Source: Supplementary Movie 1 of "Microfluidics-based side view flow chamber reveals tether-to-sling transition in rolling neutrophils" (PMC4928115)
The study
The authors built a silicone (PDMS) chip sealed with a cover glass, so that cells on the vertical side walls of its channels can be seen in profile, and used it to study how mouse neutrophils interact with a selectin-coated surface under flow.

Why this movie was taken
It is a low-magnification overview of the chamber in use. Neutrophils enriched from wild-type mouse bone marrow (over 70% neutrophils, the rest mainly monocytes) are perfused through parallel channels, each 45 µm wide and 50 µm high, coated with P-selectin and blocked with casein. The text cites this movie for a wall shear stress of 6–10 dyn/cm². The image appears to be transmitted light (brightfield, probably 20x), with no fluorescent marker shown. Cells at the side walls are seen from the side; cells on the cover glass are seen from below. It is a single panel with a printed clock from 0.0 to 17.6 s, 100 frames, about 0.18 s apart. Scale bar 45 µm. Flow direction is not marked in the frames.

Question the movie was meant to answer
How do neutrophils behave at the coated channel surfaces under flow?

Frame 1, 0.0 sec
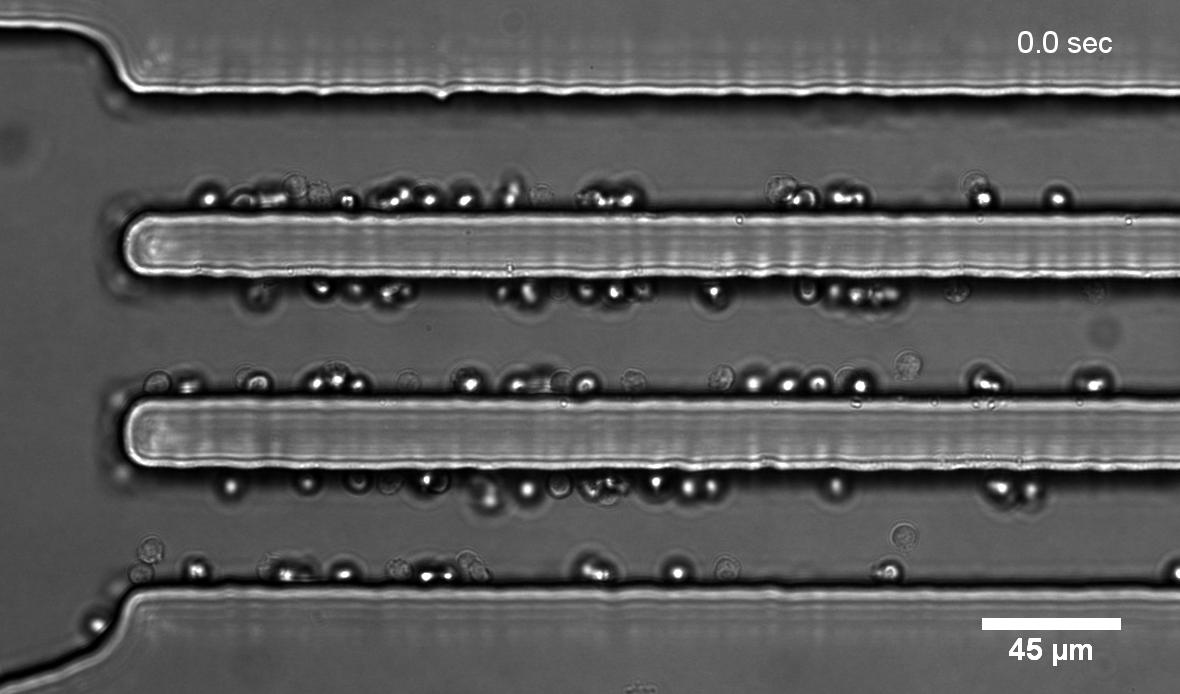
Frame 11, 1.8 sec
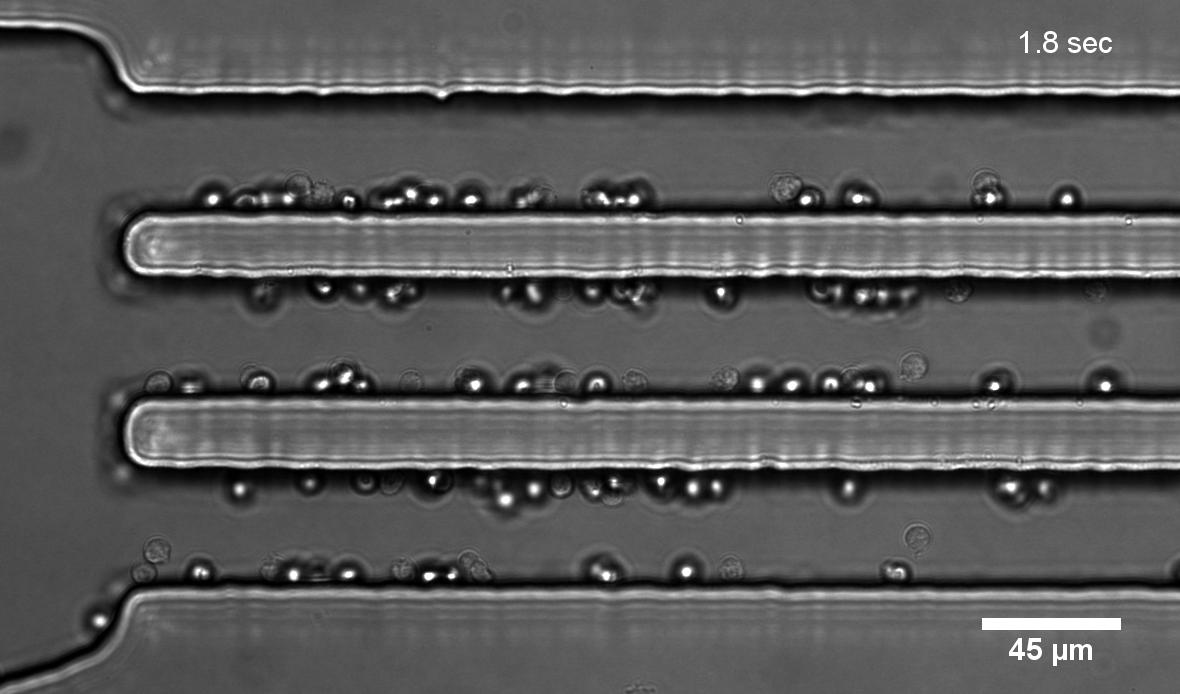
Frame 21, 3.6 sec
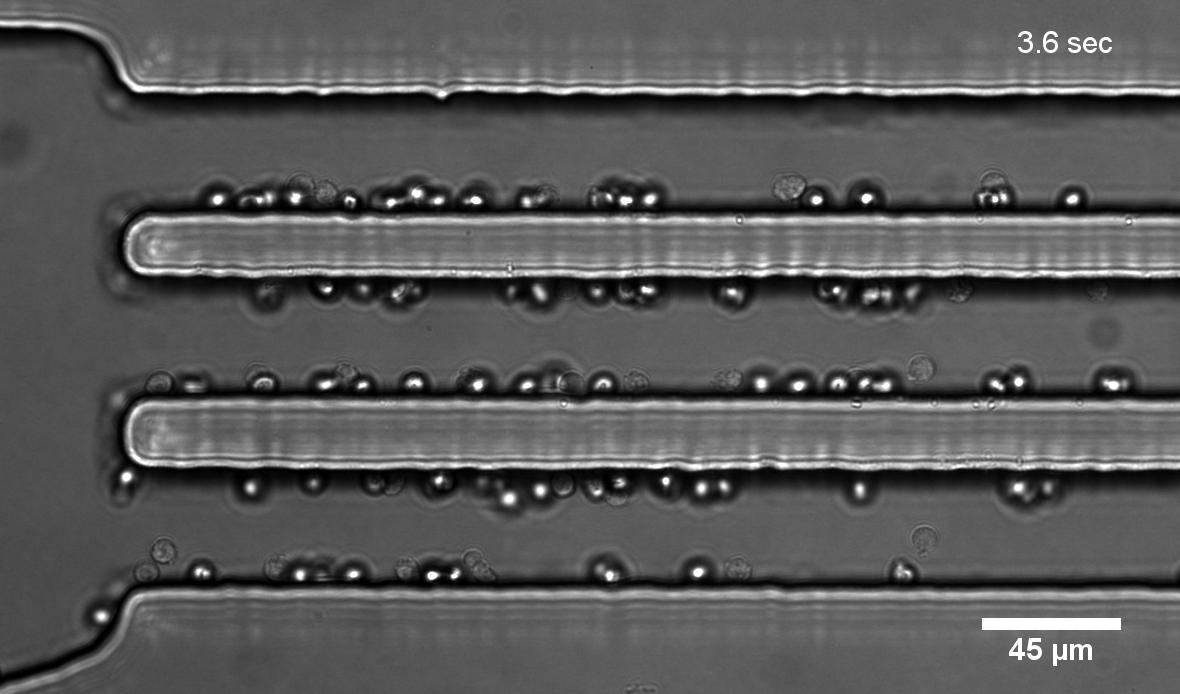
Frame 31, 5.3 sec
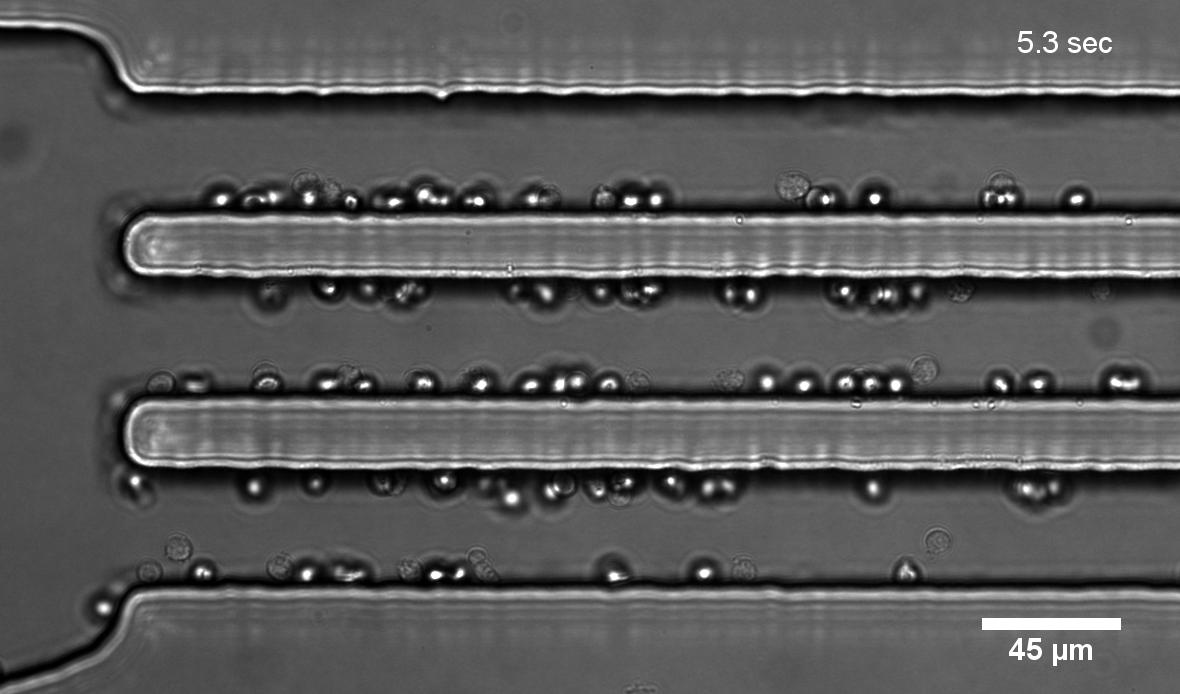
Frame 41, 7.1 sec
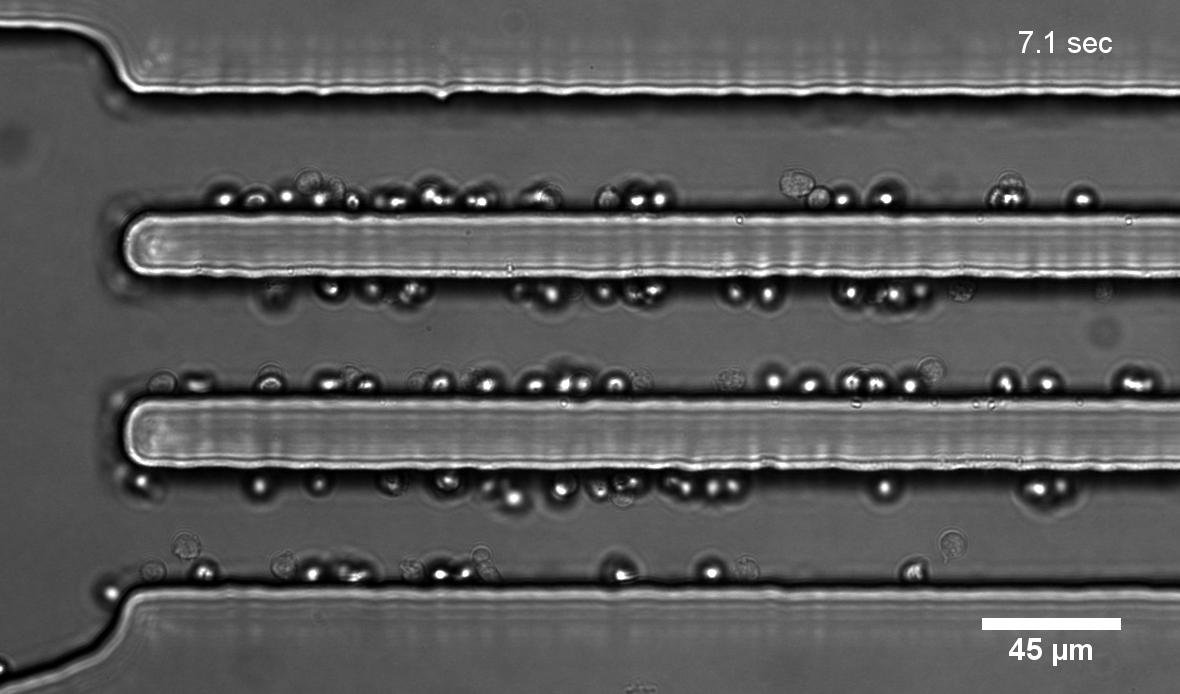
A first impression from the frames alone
A cell crossing from the wide inlet into the narrow channel does not speed up and may slow down. Seen: one wall cell creeps along the curved inlet wall and around the corner into the lowest channel. By my reading it covers roughly 14-15 µm up to 8.9 s, mostly on the curve, and roughly 9-10 µm from then to 17.6 s, at and just past the corner. Its speed falls from about 1.6 to about 1.1 µm/s. Known: narrowing the stream should raise wall shear, and selectin rolling can resist rises in shear through more bonds, tethers, slings and flattening. Inference: the same cell may be showing shear-compensated rolling across a natural shear step. Denser coating at the corner, or low shear in a recess of it, could also explain this. The notes used this cell only as evidence of supply by rolling.

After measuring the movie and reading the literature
Neutrophil keeps its pace entering a narrow channel
One white blood cell (1 of 1 seen crossing) creeping from a wide chamber into a narrow channel jumped forward twice on the bend but ended no faster than it began, although a simplified flow model says the current along its path rose several-fold.

What is missing comes first: wall shear was not measured, only one cell crosses this corner, its height is unknown, and neither coating nor tethers can be seen. The claim below is about that one cell.

A neutrophil rolling on selectin is dragged by flow and held by bonds and membrane tethers. Entering a narrower, faster stream, it might be expected to speed up. The first reader saw one cell pass from the inlet into the lowest channel and thought it slowed.

The track is clean, but "does not speed up" is half right. It covers 13.7 µm in the first half and 11.1 µm in the second. On the curve it accelerates from 0.9 to 1.6 µm/s, jumps at 4.9, creeps at 1.3-1.4, jumps at 3.8 at the lip, then settles to 0.7-0.9 in the mouth. The net slowing is unremarkable: 3 of 25 straight-wall cells slow as much, and 4-6 of 26 by half-movie ratios. The bursts are ordinary in rate. The source paper shows micro-jumps after tether breaks; that cause is inferred here.

What survives is that the cell ends no faster than it began. A depth-averaged flow model on the visible outline gives a rise from about one fifth of the channel value to the full value, 4- to 8-fold across variants, though nearer 3- to 4-fold between the windows compared. Pace was 1.15 µm/s early, 1.16 between the jumps and 0.79 late. Only 1 of 25 controls tripled its speed, so a proportional response should have shown.

Several measurements cut the other way. Speed did climb with modelled shear up to the first jump. Mean speed in every higher-shear bin exceeds that in the lowest; only medians are flat. Cells near the mouth are slower than those further along (correlation 0.53) where modelled shear is flat, so coating, crowding or selection may vary. During the late slow phase the cell comes within about one diameter of a slower cell ahead.

The paper does not treat channel entry in its text, four figures or supplement text, and none of its 3 other movies shows a mouth. Tether-stabilised rolling at high shear is known (PMC8230032), as are biphasic speed-shear curves; proportional curves exist for cell lines. This is one plausible case of known behaviour, not a demonstration of compensation. Bead mapping and many cells at the corner would decide. Separately, the paper's 5.2 µm/s citing this movie differs from my median of 1.1 µm/s.

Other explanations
1. Chance drift hides a normal response to shear (25%). For: spread in constant-shear controls is large (log SD 0.48; 3 of 25 slow as much). Against: drift would have to cancel a several-fold modelled rise.
2. Local surface: denser or fresher P-selectin near the mouth (15%). For: speed rises along the channels (Spearman 0.53, 69 tracks; medians 0.83, 0.72, 1.06, 1.10, 1.26 µm/s from mouth to right edge) while modelled shear is flat beyond the mouth. Against: coating not imaged; crowding or cell selection could give the same gradient.
3. Queueing or shielding (10%). For: the cell closes on a sharp cover-glass cell moving at about 0.5 µm/s; gap 8.7 µm at f71, 7.65 µm at f100, about one cell diameter. Against: they may be at different heights, and it does not explain the f41-56 pace.
4. Low-shear recess at the mouth: disfavoured; the model puts the recess before the bend, though cell height is unknown.
5. Tracking or camera artefact: excluded. A dim static out-of-focus spot (102 against background 75) lies near the path but did not capture the track.

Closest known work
Nearest opened: PMC8230032 (review, passages). Same: tethers and slings lower bond force and stabilise rolling at high shear, and speed jumps when one breaks. Differs: in the passages read, no single cell followed across a spatial shear step. That step in 1 cell is all that is left as new.
PMC4928115 (source, opened): same cells and chamber, micro-jumps; no shear step.
PMC10164934 (passages): neutrophils on P-selectin slow then speed up with shear, threshold 0.3 dyn/cm2; separate flow settings, far lower shear.
PMC5663538 (passages): rolling speed proportional to shear at 0.5-1.5 dyn/cm2 in cell lines, against the weak-dependence reading.
PMC6008471 (passages): leukocyte adhesion at channel expansions; opposite geometry, adhesion counted.
PMC6481702 (not opened, abstract opening only): monocyte adhesion in a stenosis.
Sundd 2012 and 2013 seen only as references in the review.

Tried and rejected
Half-movie averages as evidence of slowing (they hide two bursts; ratio ordinary). Whole-field time trend (median control ratio 1.00). Template tracking of the leading cell locked on to the wall; replaced by symmetry tracking, checked by kymograph. Pillar-2 tip cell as a repeat: it first appears at the tip at f19-20, so there is no low-shear phase. Cell B as a repeat: never reaches the corner. The second registration band in a check followed moving cells, not drift; discarded.

